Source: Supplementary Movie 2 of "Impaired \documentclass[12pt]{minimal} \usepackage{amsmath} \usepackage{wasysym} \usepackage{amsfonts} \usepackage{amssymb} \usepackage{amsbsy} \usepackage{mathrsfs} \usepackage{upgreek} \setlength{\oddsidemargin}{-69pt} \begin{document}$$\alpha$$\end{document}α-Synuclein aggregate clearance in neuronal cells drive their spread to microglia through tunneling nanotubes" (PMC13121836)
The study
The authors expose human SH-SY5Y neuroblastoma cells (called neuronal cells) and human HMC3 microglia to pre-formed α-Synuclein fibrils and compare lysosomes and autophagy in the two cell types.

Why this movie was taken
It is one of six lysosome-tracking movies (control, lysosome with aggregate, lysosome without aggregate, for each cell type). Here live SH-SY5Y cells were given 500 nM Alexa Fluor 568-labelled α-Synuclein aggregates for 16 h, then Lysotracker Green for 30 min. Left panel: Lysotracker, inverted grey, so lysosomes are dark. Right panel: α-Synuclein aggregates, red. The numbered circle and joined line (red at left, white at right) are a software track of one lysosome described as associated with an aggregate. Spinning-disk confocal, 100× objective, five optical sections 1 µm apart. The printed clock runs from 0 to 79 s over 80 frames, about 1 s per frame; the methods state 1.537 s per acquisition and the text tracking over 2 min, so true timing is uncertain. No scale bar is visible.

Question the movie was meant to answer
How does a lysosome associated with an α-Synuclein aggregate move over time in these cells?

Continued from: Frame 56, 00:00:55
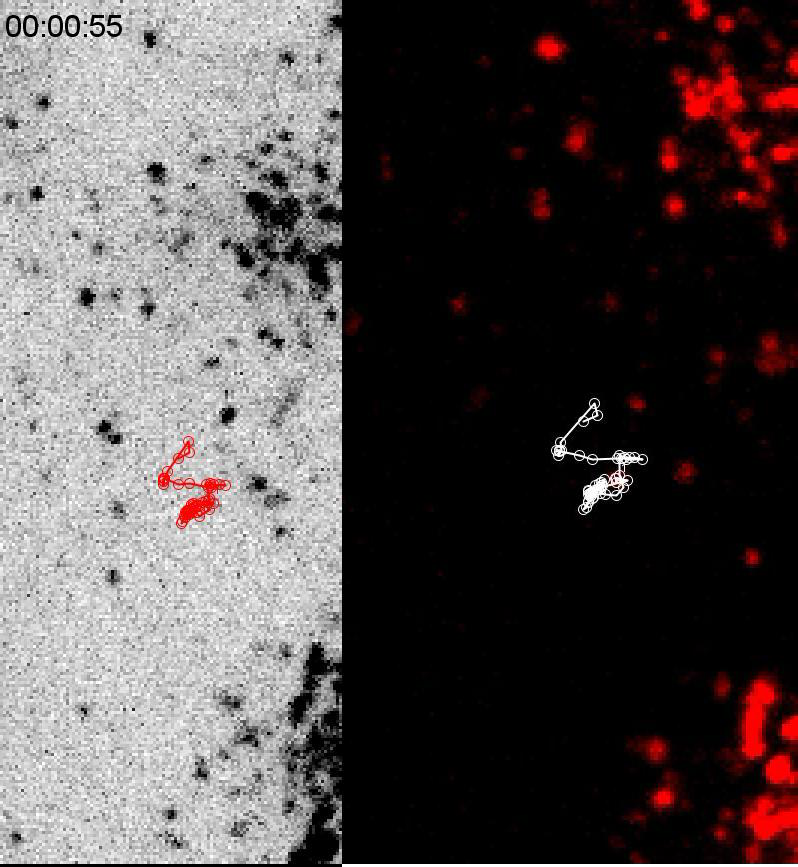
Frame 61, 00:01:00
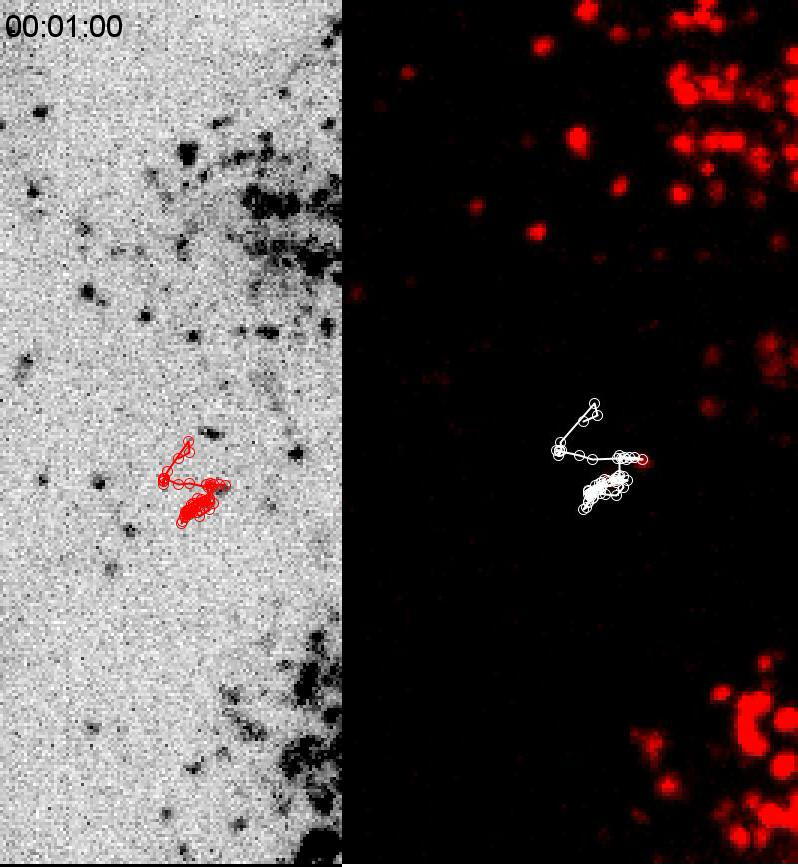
The tracked lysosome is confined again, now at the hook: after its backtrack it only jiggles there from 55 to 60 s. The escape therefore moved it from one holding site to another, as expected if motors engage briefly and then lose to opposing motors, crowding or a new contact. Faint aggregate signal stays beside it at first, but the marks later hide its cargo and acidity.

Two other carriers pass nearby in opposite directions. The earlier neighbour, still bright with Lysotracker, leaves toward the upper cell by 57 s and slows. The aggregate that left the lower crowd crosses the gap in long, straight steps, pauses at 57 to 58 s, then jumps by 59 s to the far end of the second path and stops, with an acidic organelle beside it by 60 s. It halts where the tracked lysosome turned back, perhaps at a shared microtubule or crossing.

In the upper cell, the spot that had merged at 54 s stays single and dim. The fainter pair below it, which had touched at 53 to 54 s, separates clearly by 56 s, so its contents had not permanently mixed. They stay paired until 59 s; by 60 s only one remains, its partner probably moving toward the crowd.

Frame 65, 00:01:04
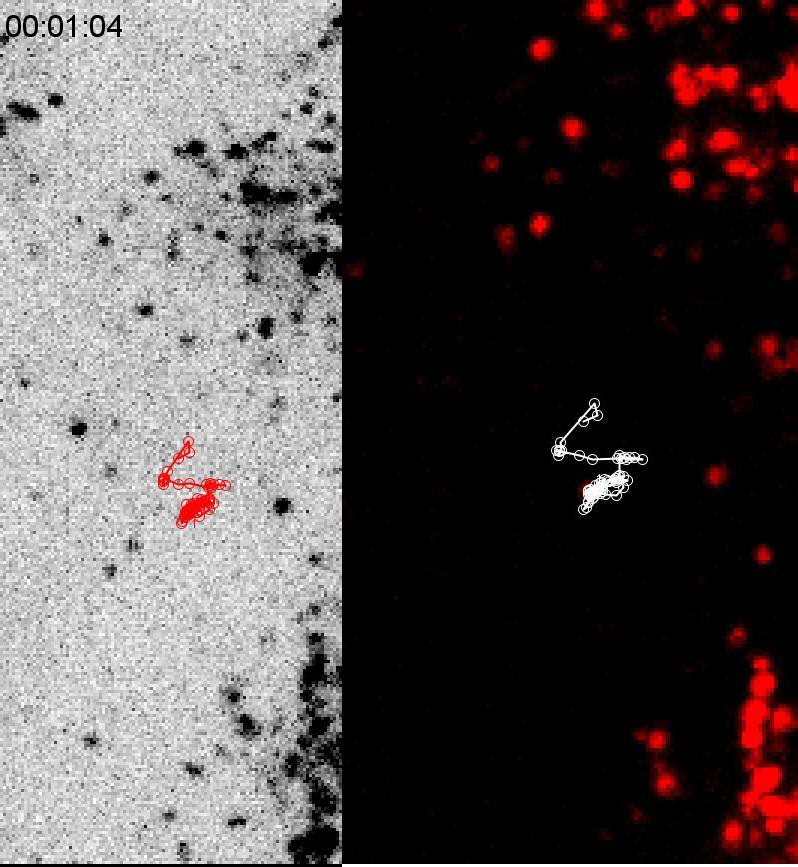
The carrier that stopped at the far end of the second path was only paused. Its aggregate apparently steps back inward along that path at 61 s, then reverses and runs away in long, fairly straight steps from 62 to 64 s, toward the lower crowd from which it came. A small acidic punctum matches it by 64 s. Sustained motor transport fits, by dynein if the crowd is perinuclear. The earlier neighbour, an acidic organelle with its aggregate, heads the same way in shorter, steadier steps, so neighbouring carriers still differ in speed.

The tracked lysosome stays confined but slips from the hook back to its old patch at about 61 s, where a faint aggregate signal appears by 64 s. The marks hide its Lysotracker. Return to a former site suggests local trapping rather than motor failure.

In the upper cell, the departed partner probably reverses: an aggregate jumps in beside the stationary one at 61 s, passes it by 62 s, then moves back and dims. Any contact was again brief.

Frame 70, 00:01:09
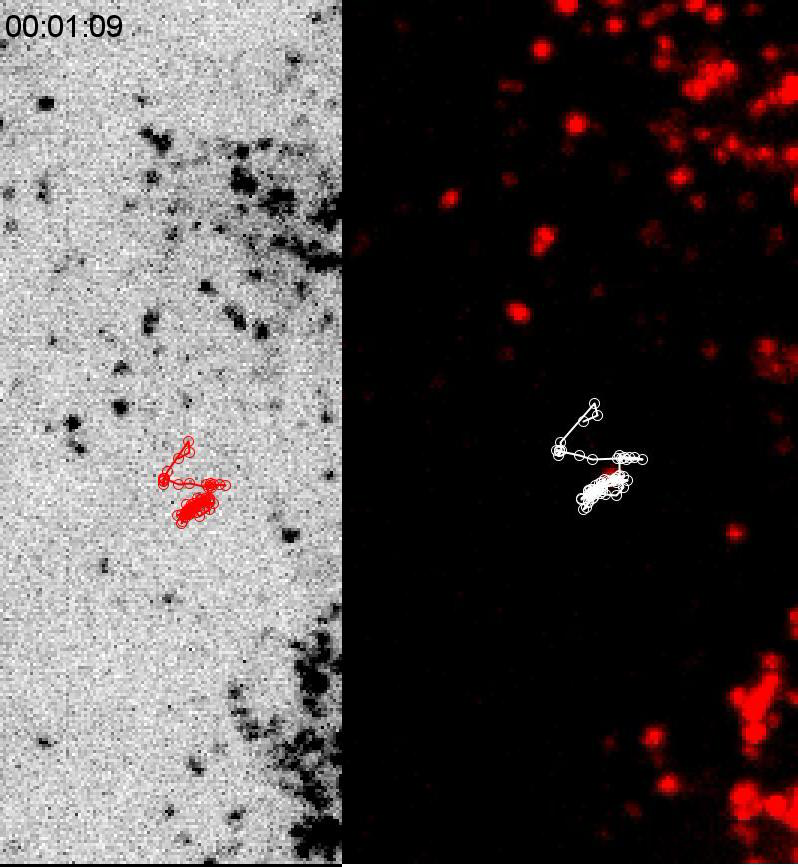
The tracked lysosome first edges to the far end of its old patch at 65 to 66 s, then returns to the hook at about 68 s. Its faint aggregate is beside the patch until about 66 s and reappears, brighter, at the hook by 69 s, so the pair made the move together. At 65 s its mark stands partly clear of the older ones, yet little or no Lysotracker signal shows there while the aggregate is also dim; loss of both suggests the organelle drifted out of focus, though lost acidity is not excluded. Repeated shuttling between two sites favours opposing motors or an elastic restraint over motor failure.

The slower aggregate carrier keeps moving toward the lower crowd until about 67 s, then mostly shifts about there, its Lysotracker and aggregate still matched. Its faster companion is no longer distinguishable, having perhaps joined the crowd or left focus.

Between the track and the upper cell, an aggregate appears at 66 s, moves steadily away from the track until 68 s, then pauses, probably after motor transport from another focal plane. An acidic punctum lies near it by 69 s.

Below the upper crowd, acidic organelles form a short chain at 68 s and a differently angled row at 69 s. They have no bright aggregate counterpart, so loading remains uneven; a shared microtubule could align them, though membrane tubulation is possible.

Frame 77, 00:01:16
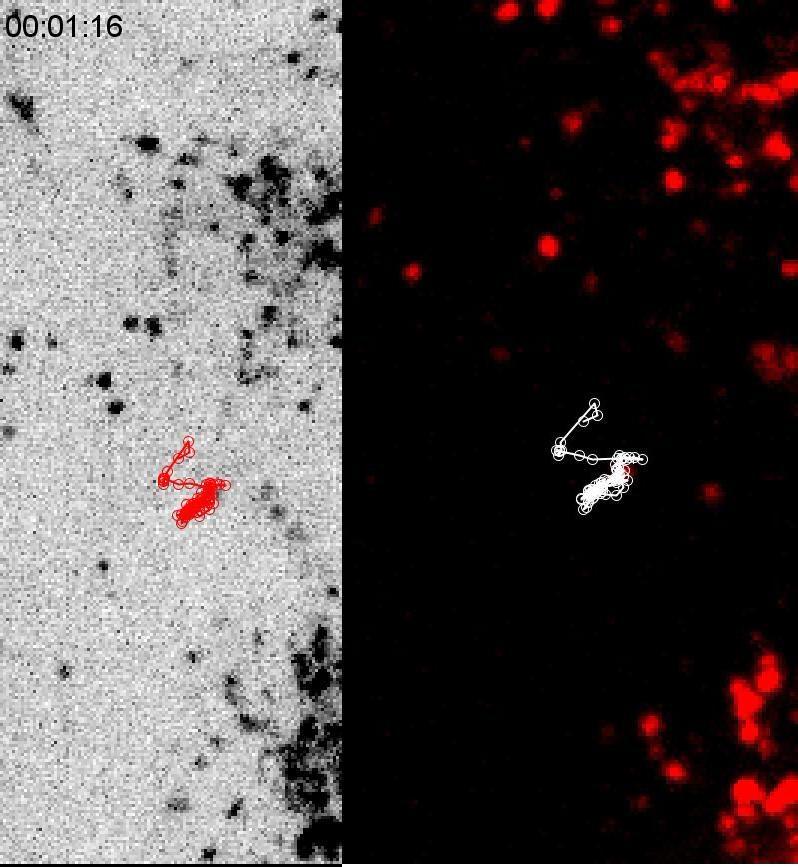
The tracked lysosome climbs from the hook toward its junction with the second path, mostly between 69 and 70 s, touches the junction at about 73 s and otherwise only shifts around there until 76 s. Its aggregate makes the same move, and by 76 s faint Lysotracker signal shows beside the marks at the matching place, so the organelle is probably still acidic and still paired with its cargo. Repeated shuttling between the same sites favours competing motors or an elastic restraint over motor failure.

The slower carrier has reversed: it steps back from the lower crowd toward the track, mostly between 69 and 70 s, then creeps. Its Lysotracker and aggregate dim together from 70 to 72 s and are both stronger again by 75 s, which suggests focus.

In the upper cell, one aggregate travels away from the crowd from 70 to 72 s while its neighbour hardly moves. The row of acidic organelles there breaks up within a few seconds, favouring separate lysosomes on a shared track over a stable tubule.

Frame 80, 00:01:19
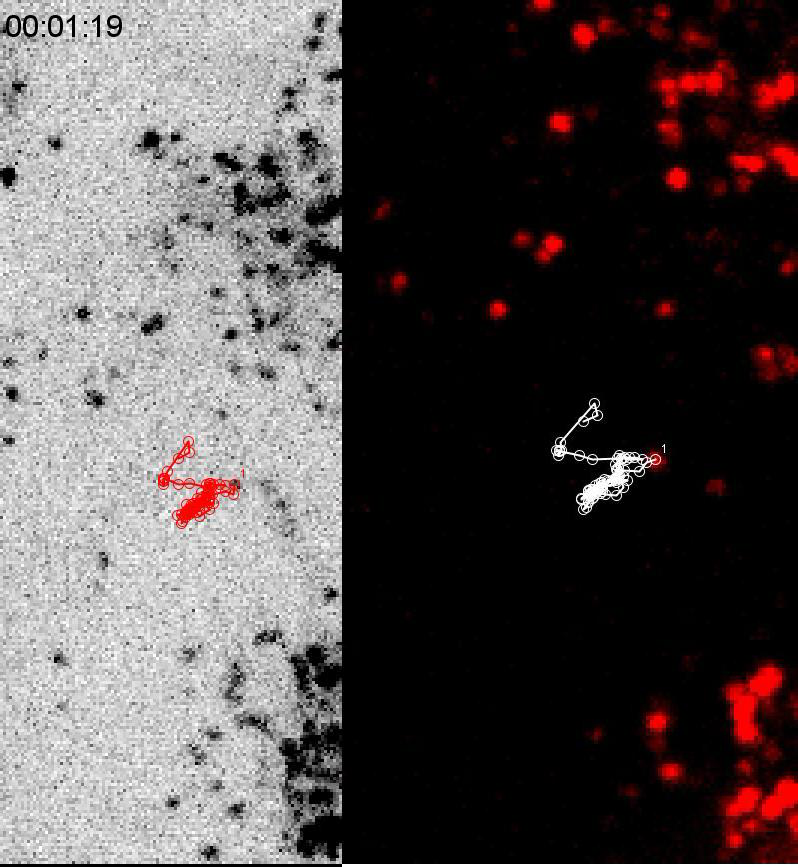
The tracked lysosome leaves its confined region and, by 79 s, passes slightly beyond its previous farthest point on the second path. From 76 s it moves in three small, successive steps in roughly one direction, first diverging from that path and then rejoining its line. Sustained progress suggests one motor team has gained control, perhaps on the same or a neighbouring microtubule; a yielding tether or drift could also carry it this short distance. Its aggregate travels with it and is now close to the final mark. Lysotracker signal shows at that mark too, but weakly and not in every frame, so the organelle is probably still acidic, with focus or partial masking the likeliest reasons for its faintness. This supports lasting association, but inside and docked remain unresolved. Over the movie, the pair combines brief runs with long, reversible confinement.

The slower carrier ahead barely moves. In the upper cell, one aggregate-bearing acidic organelle stays almost fixed while two smaller aggregates appear beside it, probably by approach or focus. Two separate acidic organelles lie end to end at 77 s, then only one is clear, so contact is likely but fusion unproven.

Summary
SH-SY5Y cells take up α-Synuclein fibrils by endocytosis and deliver many of them to lysosomal and endosomal compartments (PMC5193351), which kinesin and dynein carry along microtubules (PMC9452499). Here many aggregates and Lysotracker-positive organelles crowd two regions, probably near cell centres, while others travel between them. The tracked lysosome jiggles, makes one fast run at about 2–3 s, pauses, then runs in a new direction from 9 to 13 s. It reverses after 15 s and drifts around a hook from 20 to 25 s. It is then confined to a small patch until 51 s, steps back to the hook by 52 s, returns to the patch at about 61 s and is on the hook again by 68 s. From 76 to 79 s it advances just past its earlier farthest point. Brief motor engagement, opposing motors and local restraint could together produce this pattern. Neighbouring aggregate carriers run while it is held, so transport in the region has not stopped. Its Lysotracker signal is strong in the early runs, still clear at 38 s and only faint late, at times near background. The aggregate fades too, so focus and masking by the track marks are likelier than lost acidity, which remains possible.

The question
This lysosome moves intermittently: two short early runs, long reversible confinement and a modest late advance. Its net displacement is only about an eighth of its path, most of which lies in repeated local steps (compare 0, 13, 25, 47 and 79 s). The aggregate shares its runs, the hook and the final advance, supporting physical association. In nearby carriers the aggregate trails only while the organelle moves and overlaps it at pauses, so the lag mainly reflects sequential exposures; inside and docked remain unresolved. The movie answers the question clearly for this track but only partly for the cells: it follows one organelle, with uncertain timing and no scale bar. In the companion movies, a control lysosome covers a long, mostly one-way path with pauses (net about half its path), while an aggregate-free lysosome in exposed cells also shuttles back and forth (about a ninth). With one track each, confinement cannot be assigned to the aggregate.

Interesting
First, the tracked lysosome repeatedly returns to the same patch and hook (51–70 s). Opposing motors or an elastic contact, perhaps with the endoplasmic reticulum, could hold it; motor-driven vesicles can pause and reverse without any tether (PMC10662051). The shuttling is moderately certain, its cause is not. Imaging microtubules and ER, then acutely inhibiting dynein or depolymerising microtubules, would separate these.

Second, different carriers slow or turn near the second path (38–45 s, 59–62 s), where the tracked lysosome also turned. This may mark a microtubule crossing. Confidence is low to moderate, because few carriers passed. Pause maps over labelled microtubules would test it.

Third, aggregates meet and part within seconds (25–27, 40–41, 53–56 s), which argues against full fusion but allows brief exchange or mere overlap in projection. Confidence in separation is moderate; in exchange, low. Cells loaded sequentially with two fibril colours, plus a lysosomal membrane marker and faster volumetric imaging, would reveal any transfer.

